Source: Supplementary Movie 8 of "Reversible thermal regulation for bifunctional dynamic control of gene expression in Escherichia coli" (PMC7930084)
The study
The authors build a temperature-sensitive two-way gene switch, based on the regulator CI857 and the repressor PhlF, and test it in E. coli for controlling colony patterns, cell morphology and polymer synthesis.

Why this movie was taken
It is the dual-step test of the morphology version of the switch. E. coli JM109SGL carries constructs 145+221, in which the reporters are replaced by the cell skeleton gene mreB (low-temperature output) and the cell division gene ftsZ (high-temperature output). Cells grown overnight at 30 °C were loaded into chambers of a microfluidic device with flowing fresh LB: 30 °C for 1.5 h, 33 °C for 2.5 h, then 35 °C. Single bright-field view, 100x objective, no fluorescent marker. Printed labels give elapsed hours (0.00 to 8.95) and temperature. The interval is 3 min in the supplement (5 min in the methods). Stated scale bar 2 µm; the short white dash is probably this bar. The object between clock and dash is not explained.

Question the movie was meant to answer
Do the shape and length of the cells change as temperature is stepped, and if so, when and how much?

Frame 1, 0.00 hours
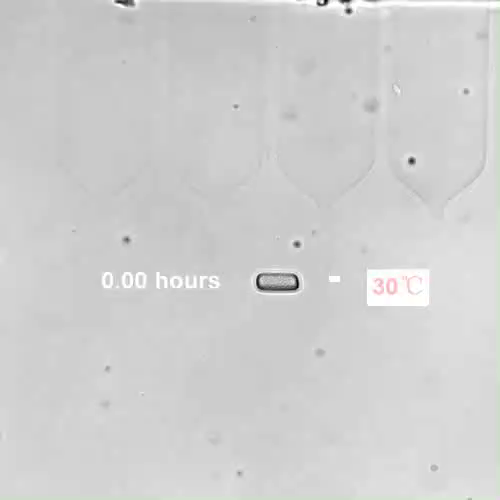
The system is an *E. coli* strain whose shape machinery is tied to temperature. MreB forms membrane-associated filaments that guide wall synthesis along the rod's sides, while FtsZ assembles the midcell ring that starts division, so their balance helps set how far a cell elongates before it splits. CI857 is a heat-labile repressor. In the likely wiring, active CI857 at 30 °C keeps ftsZ and PhlF off, leaving mreB on; as warming weakens CI857, ftsZ and PhlF rise and PhlF shuts mreB down. Native copies of both genes presumably remain. In the study's companion movies, cultures of this strain are compact and round at 30 °C, rods at 33 °C and often filaments at 35 °C, so strong extra FtsZ probably blocks division here and warming should lengthen cells. The steps ask whether that happens within hours, with a lag while old protein is diluted by growth.

At 0.00 hours and 30 °C, no filament is visible. The best candidate for a living cell is a small bright body about 2 µm long beside the inner wall of the right-hand chamber. The larger rod beside the clock, about 8 µm by 3.5 µm, is much wider than that body and is probably a chip mark: objects of other shapes sit at the same place in the companion movies.

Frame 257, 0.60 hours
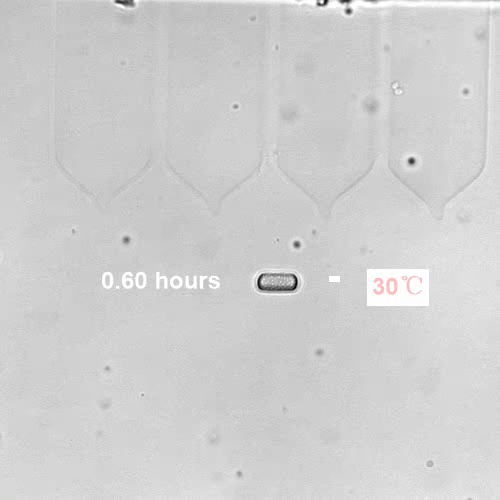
A single founder cell beside the inner wall of the right-hand chamber divides at 30 °C. At 0.00 hours it is one short body about 2 µm long; it develops a waist by 0.20 hours, shows two clear lobes by 0.40 hours, and is two separate ovoid daughters, roughly 1 and 1.4 µm long, by 0.60 hours. Their combined length rises by about a tenth between 0.40 and 0.60 hours while focus holds steady, so the split is real growth and division rather than a sharper view. The founder has therefore begun to recover from overnight culture within minutes of meeting fresh LB, and the compact daughters match the round form this strain takes at 30 °C, though small stationary-phase cells would look similar.

The rod beside the clock does not lengthen; it shrinks slightly, from about 7.8 to 7.5 µm, which confirms that it is no growing cell. The chambers hold no filaments, so extra MreB is not blocking division.

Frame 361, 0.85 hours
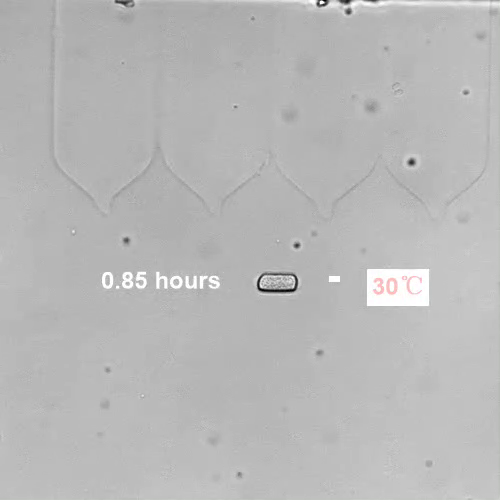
The two ovoid daughters keep elongating at 30 °C. Their combined length rises by about 17% between 0.60 and 0.80 hours, from roughly 2.4 to 2.8 µm, which would double them in about 50 minutes; at 0.85 hours they appear only as two faint rings because focus shifts, so that last frame says nothing about their size. The gain is small in absolute terms, about 0.2 µm per cell, but both cells show it. Overnight-grown cells must rebuild ribosomes before reaching full speed, so this pace fits cells leaving lag.

Neither daughter has divided, and neither stretches into a filament. The circuit should still be in its mreB-on state, and whatever MreB it adds is compatible with compact, dividing cells. The rod beside the clock has not lengthened.

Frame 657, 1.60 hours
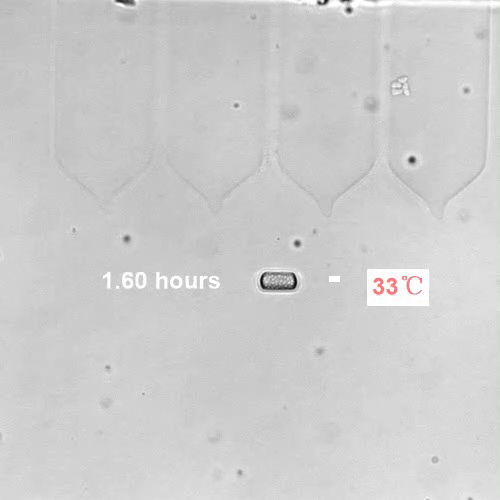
The two daughters elongate, divide and found a clear microcolony of living *E. coli*. Each reaches about 2–2.5 µm by 1.15 hours, develops a waist, and splits, giving four cells by 1.35–1.40 hours. By 1.60 hours the group is about 3.5 µm across and one of the four is constricting again. Combined cell length doubles in about 35–40 minutes between 0.60 and 1.30 hours, so the cells had reached nearly full speed while still at 30 °C.

The 33 °C label comes on at 1.35 hours, as this second round of division finishes, so the growth reflects recovery in fresh LB rather than the temperature step. At 30 °C, where mreB should be on, the cells stay short and separate, so any excess MreB is not blocking division here. The step is only about 15 minutes old, probably too recent for FtsZ and PhlF to build up or for existing MreB to be diluted by growth.

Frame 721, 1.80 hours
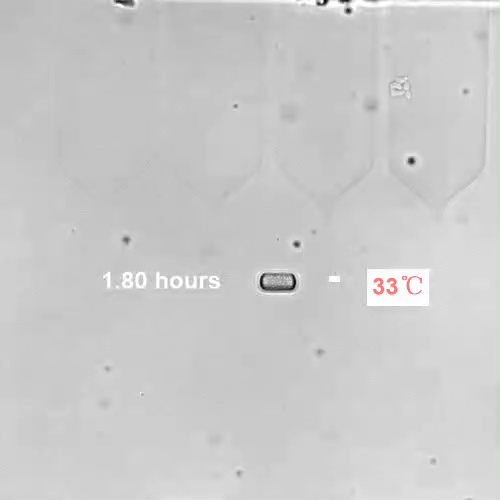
The microcolony keeps growing at 33 °C, and one division can be followed: the cell on the side facing the chamber, pinched at 1.60 hours, parts into two daughters by 1.70 hours, and the outer daughter swings outward. That makes five cells by 1.80 hours, with waists forming in several others, and the group extends from about 3.5 to 4 µm across. Focus swings briefly around 1.75 hours but recovers by 1.80, so the gain is real. It is about the change expected from cells doubling every 35–40 minutes, the pace they had already reached at 30 °C, so the step has not visibly changed growth.

No cell stretches into a filament or visibly shrinks. That fits a circuit still early in its response: even if warming has begun to weaken CI857, FtsZ and PhlF must first be made, and only then can PhlF cut *mreB* transcription. Less than one generation of growth since the step would also leave most of the existing MreB, if stable, undiluted.

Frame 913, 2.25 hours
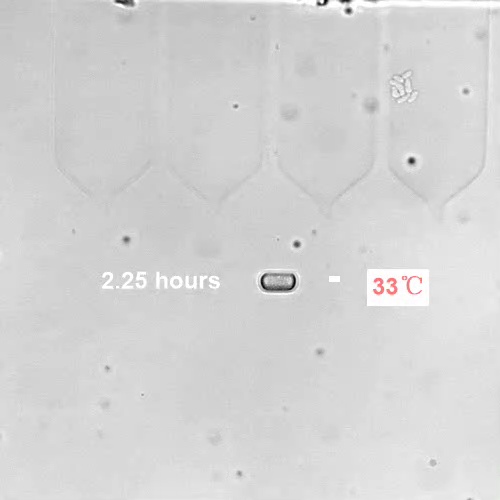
The microcolony is in active exponential-like growth at 33 °C, with division keeping pace with elongation. Over 27 minutes it spreads from about 4 µm across to roughly 5 by 6 µm, and its five cells become about eight. Single divisions can be seen: a cell by the wall splits by about 1.90 hours and the top pair separates by 2.10. Some outer rods angle away as growing neighbours push them outward. The gain suggests a doubling time of roughly 35–45 minutes.

Most cells are now distinct rods about 1.5–2.5 µm long and about 1 µm wide, longer for their width than the ovoid newborns of 0.60 hours. That is a change of shape, from compact towards rod-like, but it began at 30 °C as the cells left lag, so recovery explains it at least as well as the switch. There are no filaments. About 54 minutes after the step, the cells have had little more than one generation at 33 °C, so even a complete stop in extra MreB synthesis would leave nearly half of a stable pool. CI857 is probably only partly weakened at 33 °C, so any rise in FtsZ may be modest.

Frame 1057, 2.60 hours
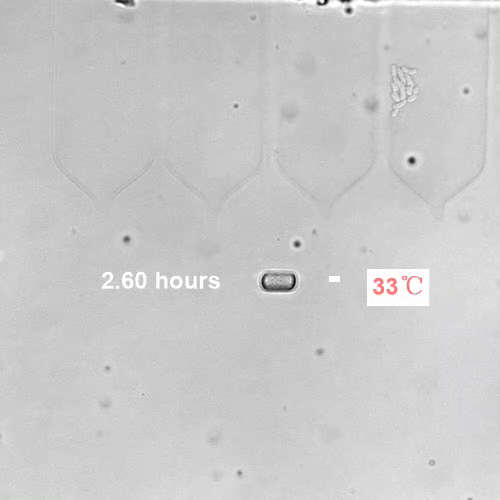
The microcolony keeps growing exponentially at 33 °C, and its cells still divide at about their earlier size. Over 21 minutes it lengthens from about 6 to 9.5 µm along the inner chamber wall while staying about 5 µm wide, and the bodies rise from roughly eight to ten to perhaps 14–16. That fits the earlier doubling time of about 30–40 minutes. Several cells now lie lengthwise beside the wall, and from 2.45 hours a short chain extends from the lower end. The wall probably blocks sideways spread, so elongating rods push one another along it; this changes colony shape, not cell shape.

Most cells remain about 1.5–2.5 µm long, with no filaments and no measurable shortening. About 70 minutes after the step, they have had roughly two generations, so a complete stop in extra MreB synthesis would leave about a quarter of a stable excess pool. Dilution lag alone is becoming a weaker explanation; 33 °C may only partly flip the switch, or native MreB and FtsZ may buffer cell size.

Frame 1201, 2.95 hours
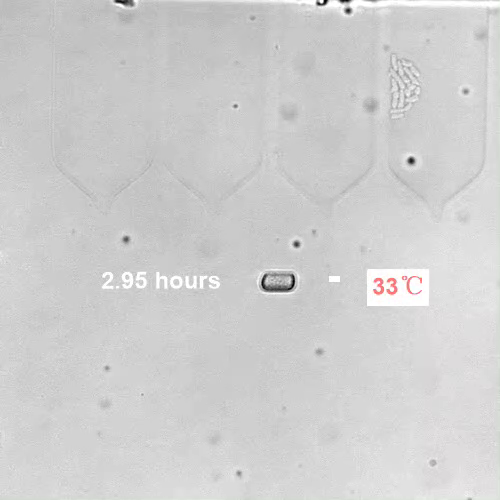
The microcolony completes most of another doubling at 33 °C, and its cells keep dividing as rods rather than changing form. Over 21 minutes it spreads from about 9.5 to nearly 12 µm along the inner wall and from 5 to about 6 µm across, while the bodies rise from roughly 14–16 to perhaps 20–25. It also packs into a half-dome: growing rods push neighbours into the gaps, wall-side cells stay roughly parallel to the wall, and the lower chain merges into the group with its end cell lying across it.

Most distinct cells measure about 2–3 µm, perhaps slightly longer than before, though focus affects their apparent ends. If real, this goes against shortening by extra FtsZ; it more likely reflects cells that left stationary phase small reaching their normal size in LB. About 90 minutes after the step, roughly 2.5–3 generations would leave only an eighth to a sixth of a stable MreB excess, which further favours a partial switch or buffering by native proteins over dilution lag.

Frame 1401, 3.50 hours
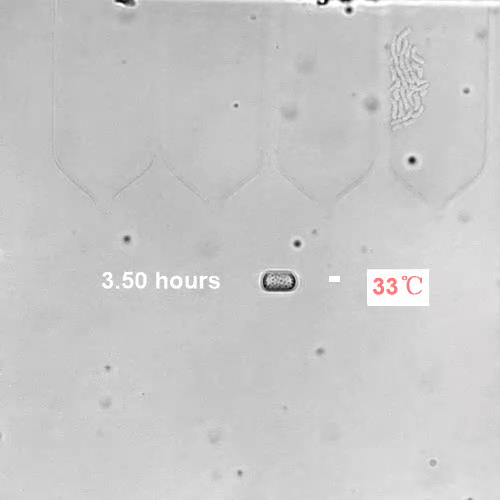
The microcolony goes through most of another doubling at 33 °C, and division keeps up with growth. Over 33 minutes it spreads from about 12 to 18.5 µm along the wall and from 6 to 7 µm across, with visible area up about 1.7-fold, a doubling time near 40–45 minutes. About two thirds of the lengthening is away from the chamber's tapered end, probably because growing rods are pushed along the wall.

Bodies reach perhaps 30–40. Several at that leading end look curved and about 3–5 µm long, but the typical rod is no longer than at 2.95 hours, so these are probably daughters still touching end to end, bent by crowding. The small lengthening seen by 2.95 hours has levelled off instead of growing into filaments. In this strain strong FtsZ production at 35 °C goes with filaments, so the plateau suggests that 33 °C gives at most a modest FtsZ rise. The cells stay narrow, without the rounding expected from MreB loss, so native MreB probably still maintains the rod shape.

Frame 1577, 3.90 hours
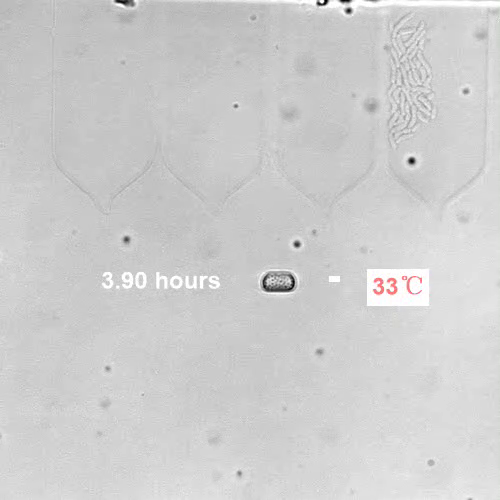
The microcolony keeps growing at its earlier pace near the end of the 33 °C phase, and division keeps up well enough that no runaway filamentation appears. Over 24 minutes it spreads from about 18.5 to 24.5 µm along the wall and from 7 to 8.5 µm across. That is roughly a 1.5–1.6-fold gain in area, again fitting a 35–40 minute doubling. Both ends now advance about equally. A few edge cells briefly jut out and are no longer visible there soon after, so they were probably turned, pushed or carried off.

Most distinct cells still look about 2–4 µm long and narrow. The longer, bent bodies noted at 3.50 hours have not become clearly longer or more common, which favours unseparated daughters or crowding over a progressive division block by excess FtsZ. After about four generations, a stable MreB excess no longer being made would be down to about one sixteenth, so dilution lag hardly explains the unchanged shape. A partial switch or native buffering remains likelier, making this a useful baseline for 35 °C.

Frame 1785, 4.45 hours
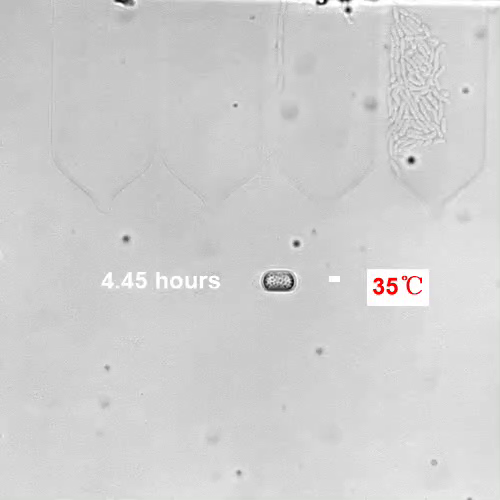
The microcolony keeps growing through the step to 35 °C, now spreading into the chamber as well as along its wall. Over 33 minutes it widens from about 8.5 to 11 µm and gains a few micrometres toward the tapered end, where a few cells line the wall. Its other end has reached what is probably the chamber mouth. Visible area rises only about 1.4-fold, less than a 35–40 minute doubling predicts, but cells jut out there from about 4.10 hours and some may be leaving with the flow, so slower growth is not established.

Most cells still look like rods about 2–4 µm long. They appear straighter and more separate than at 3.90 hours, but focus and packing could explain that. With at most about 27 minutes at 35 °C, less than a generation, any new FtsZ has had little time to alter division, and MreB little time to dilute.

Cells also enter the neighbouring chamber. A chain dips in through its mouth at 4.15–4.20 hours, lies along the wall by 4.25, and with further pieces lines some 14 µm of it by 4.45. It was carried or pushed in from outside rather than grown in place, which makes the mouth a route by which cells spread between chambers.

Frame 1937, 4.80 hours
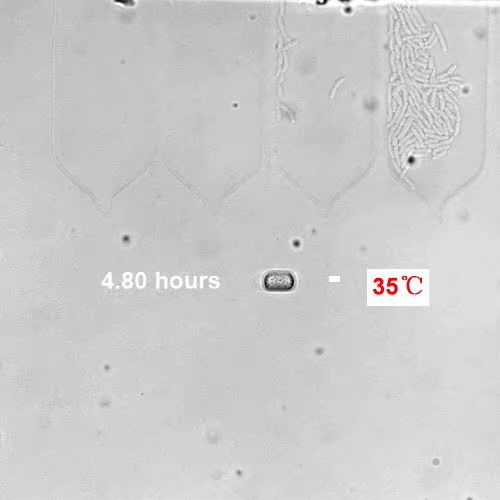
The microcolony keeps growing at 35 °C as rods, and growth pressure now pushes it into the open chamber. Over 21 minutes its lower half widens from about 11 to 13 µm, and a few cells slide about 3 µm farther along the tapered wall. Neighbouring rods line up in parallel patches, as crowded, elongating cells do. Near the mouth the packing loosens and cells jut out, so net area rises only about 1.2-fold; some cells are probably being lost there, making colony area a poor growth measure now.

Most cells remain about 2.5–4 µm long, though a few at the loose edge reach 5 µm, perhaps as undivided pairs. At most 48 minutes after the step, little more than one generation, no shortening, filamentation or rounding is evident.

The neighbouring wall's outlines now resolve into chained rods, confirming that they are cells. A curved cell about 4 µm long appears in that chamber by 4.55 hours, too abruptly for growth, so it was probably carried in; it lengthens to nearly 5 µm by 4.80 hours, so it is alive and growing.

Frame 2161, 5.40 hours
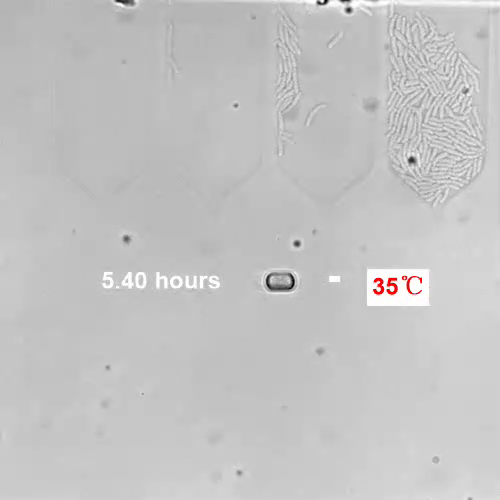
The microcolony grows in at near its earlier pace at 35 °C until the chamber walls confine it. Its cells reach the tapered tip by about 5.20 hours and the opposite wall soon after, and visible area rises roughly 1.6-fold in 36 minutes despite likely losses at the mouth. Confined, elongating rods swing into line with neighbours, forming parallel patches.

Most cells still measure about 2.5–4 µm. At most 84 minutes after the step, roughly two generations, neither shortening, filamentation nor rounding is clear. FtsZ may not have risen enough, or native proteins may be buffering its effect.

The loose curved cell next door probably drifts deeper, lengthens to about 7 µm as a notched pair by 5.10 hours, and about 5 µm remains by 5.30 hours, as if a daughter had detached. This supports reading some long bodies as undivided pairs. The wall group there widens to about 4 µm, and a few rods appear one chamber farther along, too suddenly for local growth, so probably carried in.

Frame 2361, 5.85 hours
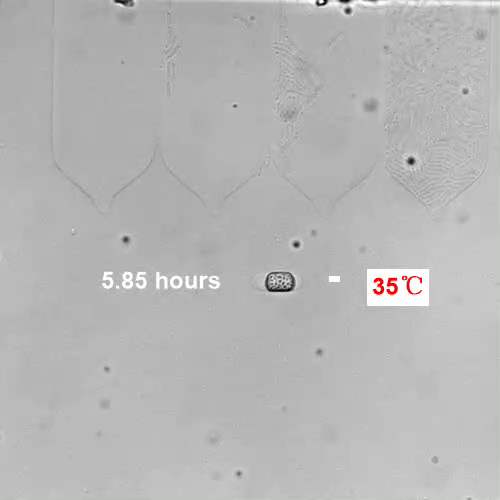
The cells at 35 °C keep elongating quickly, and the microcolony now fills its chamber. Its rods close the last gap near the mouth by about 5.65 hours. After that, colony area can no longer report growth; further biomass must leave by the mouth or pack more tightly. Cells near the tapered tip form parallel layers, probably because growth against the walls forces them into line.

The loose curved cell next door is a better gauge: it lengthens from about 5 to 8.5–9 µm by 5.70 hours, a doubling time near 25 minutes, without visibly separating. It then probably joins the wall group, which bulges to about 8–9 µm wide. This could be a late division or an unseparated pair. Because this strain can become filamentous at 35 °C, it could also be a first sign of an FtsZ-driven delay, but one cell does not establish that.

Packed rods remain mostly about 2.5–4 µm, some near 5 µm, no longer as a group than in the late 33 °C phase, at most 111 minutes after the step. Their faintness at 5.85 hours is focus loss, not lysis.

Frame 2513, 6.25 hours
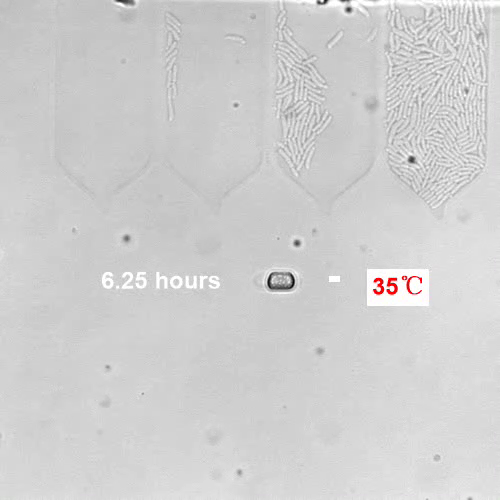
The cells still grow and divide as rods at 35 °C, and the less crowded groups now report growth better than the full chamber. The next-door wall group extends to about 30 µm along its wall and 10 µm across, fanning into patches of aligned rods and rounding the bend toward the tapered end. The small group one chamber farther along lengthens from roughly 13 to 19 µm and becomes about two cells wide in places. Both gains fit a doubling time of around 30 minutes, though arriving cells could contribute. The full chamber's aligned patches keep rearranging, probably as elongating cells push neighbours toward the mouth.

With focus restored, intact rods confirm that there was no mass lysis. Most are 3–4.5 µm long, with none near the 8.5 µm seen earlier, so a late division or unseparated pair explains that cell better than an FtsZ block. At most 135 minutes after the step, the cells are somewhat longer than the early 33 °C cells, not shorter or rounder; faster growth could explain this.

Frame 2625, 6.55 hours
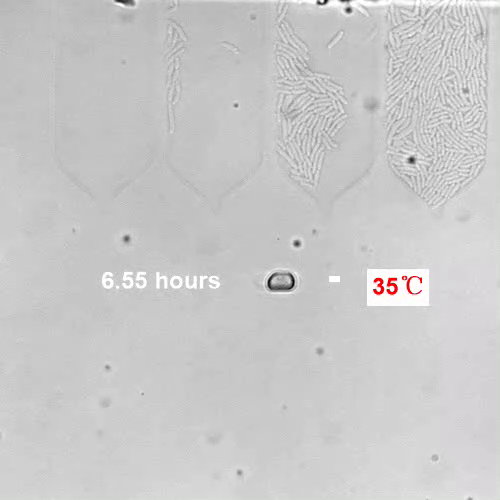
The *E. coli* keep growing and dividing as rods at 35 °C, with no new sign of a switch-driven shape change. In the partly filled chamber, the wall group spreads from about 10 to 13 µm across and 2 µm farther toward the tapered tip. Its area rises roughly 1.4-fold in 18 minutes, consistent with a 30–40 minute doubling time, though arrivals or losses could contribute. An outer row swings outward between 6.40 and 6.45 hours, and the notch between two lobes largely fills. That is too abrupt for growth alone; pressure from elongating cells, perhaps aided by flow, probably released it. In the sparse group one chamber farther along, a wall-side cell bows outward, as if compressed end to end.

Most rods remain about 3–4.5 µm. A loose rod near the partly filled chamber's mouth stays near 4 µm, so it may be growing slowly or be damaged. At most 153 minutes after the step, with four to five generations passed, dilution lag is an even weaker explanation; a partial switch or native buffering remains likelier.

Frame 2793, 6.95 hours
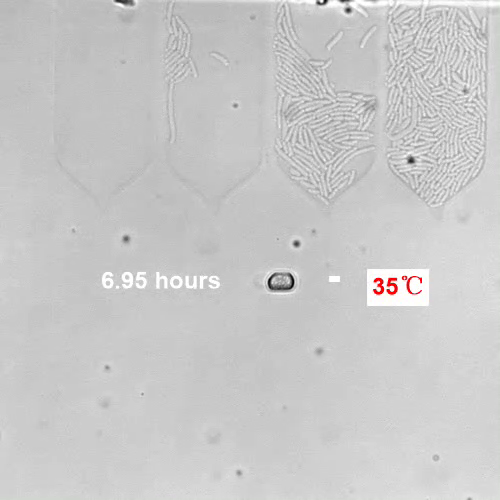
The *E. coli* in the partly filled chamber keep growing at 35 °C and now bridge it to the opposite wall. Their group gains roughly half again in area over 24 minutes, a doubling time near 40 minutes, though arrivals and losses make this rough. The front bulges across in steps, reaching the far wall by about 6.90 hours, while another lobe lines the tapered tip. The rods in the central band lie mostly along the direction of spread, probably because growth pushes them into line. In the full chamber, packing loosens near the mouth from about 6.75 hours and rods look more disordered, probably as cells escape.

Most rods remain about 3–4.5 µm, some in the full chamber perhaps shorter. The slender strand about 10 µm long at the sparse group's end could be touching cells or a delayed division, so it does not establish filamentation. The loose mouth rod stays near 4 µm, strengthening the view that it is hardly growing. At most 177 minutes after the step, no population-wide shape switch is evident.

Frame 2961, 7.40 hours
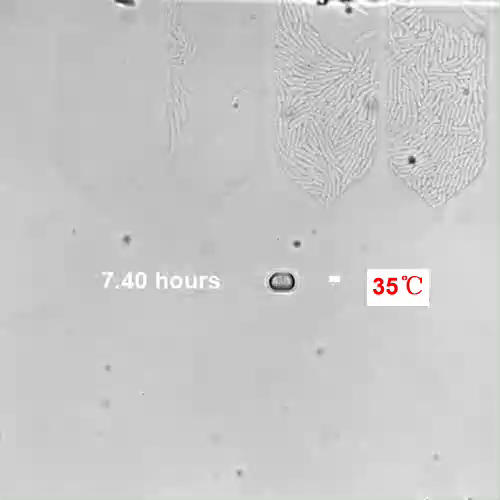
The *E. coli* at 35 °C keep growing as rods, and in the chamber they recently bridged growth now drives them toward the mouth. The empty pocket beside its tapered tip is mostly filled by 7.05 hours and closed by 7.10, faster than division alone allows, so neighbouring rods were probably pushed or swung in. With tip and side walls blocked, the front then advances about 7 µm mouthward, and the transverse central band tilts into fans. Area rises only about 1.3-fold in 27 minutes, but losses at the mouth could hide faster growth.

The sparse group's slender strand breaks at 7.10 hours, so it was at least two cells, and rods slide in alongside by 7.20–7.25 hours. Its deepest cell, however, keeps lengthening from about 6 µm at 7.10 to 9.5 µm at 7.40 hours with no septum visible, a doubling time near 27 minutes. That is two to three times a typical rod, so division is clearly late in this cell, as mild FtsZ excess could cause, though one cell proves nothing. The loose cell beside that group has shifted about 8 µm deeper by then, probably carried by flow.

Where focus is good, most packed rods show no rounding or general change in length. At most 204 minutes after the step, partial switching or native buffering remains the better explanation for them.

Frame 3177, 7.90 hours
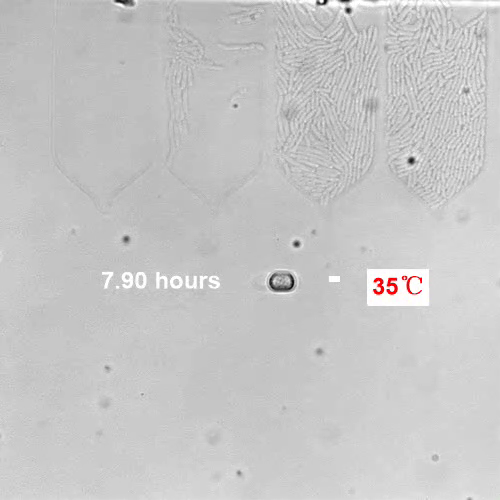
The *E. coli* keep growing at 35 °C, and the bridged chamber fills to near its mouth, most of its pocket closed by about 7.60 hours. Further growth there must leave through the mouth, and rods along one side wall now form long columns pointing that way, as expected when elongating cells push each other toward the only exit. By 7.90 hours small gaps reopen at the mouth, so some cells have probably left.

In the sparse chamber the wall group widens from about 4 to 7 µm, and a short chain juts out from about 7.60 hours. The deepest cell reaches about 10.5 µm by 7.50 hours; by 7.75 a notch probably marks off its last 6–7 µm, so it divides late instead of becoming a permanent filament. A bent strand enters at the mouth by 7.60 hours, probably carried in, and lengthens to about 8 µm without separating; it may be a late-dividing cell or linked daughters.

The longest rods next door exceed those deep in the first-filled chamber, although typical lengths overlap. In this strain more FtsZ at 35 °C goes with longer cells, so crowding and poorer nutrient access are better explanations for short deep rods than rising FtsZ. At most 234 minutes after the step, rods have not rounded.

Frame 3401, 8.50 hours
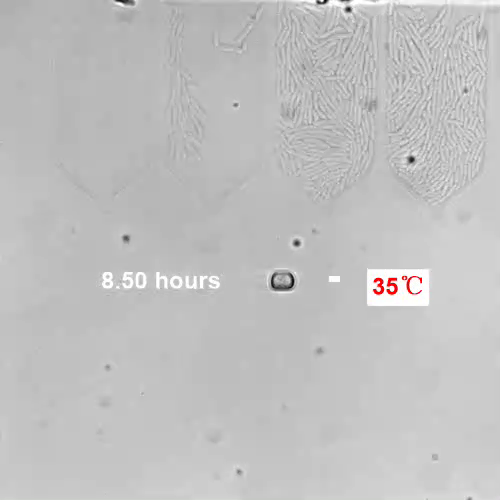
The *E. coli* keep growing at 35 °C, but loosely held cells are now lost or displaced, so occupied area no longer tracks growth. In the sparse chamber, the wall group keeps its jutting chain until about 8.30 hours, then thins from about 7 to 3 µm near the mouth as its deeper part fans out to 6–7 µm. That is too abrupt for division alone; flow or release of growth pressure probably moved the cells.

The bent strand there shows notches between segments of about 2–3 µm by 8.10–8.20 hours, so it is a chain of daughters rather than one undivided filament. At 8.35 hours, within a single 3-minute step, its ends fold up and rods from the mouth swing against it. The angular figure about 15 µm long that results is thus an assembly of touching cells, not growth of the strand.

In the two full chambers, aligned patches keep turning. Deep rods in the first-filled chamber are not clearly shorter than their neighbours' at 8.50 hours, when softer focus blurs boundaries. At most 270 minutes after the step, most cells remain rods a few micrometres long, without rounding.

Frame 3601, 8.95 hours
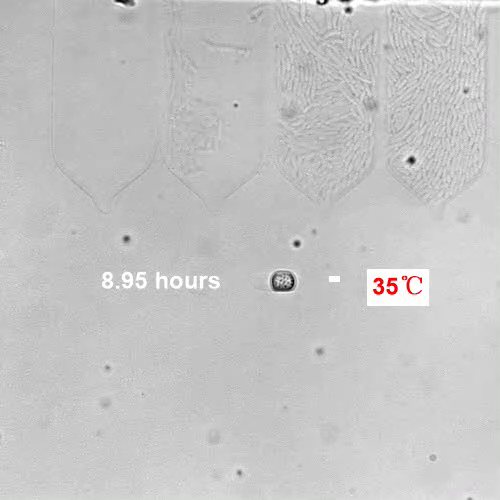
The *E. coli* end the movie as rods at 35 °C, and the angular figure in the sparse chamber comes apart. Between 8.60 and 8.65 hours the rod that linked it towards the mouth disappears, probably swept away, leaving the original bent chain about 8 µm long, with its notches still visible and a sharply angled end. Daughters that stay linked after septation explain this better than one undivided filament. Beside it, the deeper wall group spreads from about 7 to 9–10 µm, bulging abruptly around 8.80 hours, so growth pressure or flow probably displaced rods.

Rods deep in the first-filled chamber line up towards its mouth. At 8.70–8.75 hours, in good focus, typical rods there are about as long as those next door; only the longest cells next door exceed them, so a real size difference between chambers is not established. The later fading is focus loss.

At most 297 minutes after the step, cells are modestly longer than the early 1.5–2.5 µm ones, without rounding or widespread filamentation. Bright-field images cannot distinguish partial switching from native buffering.

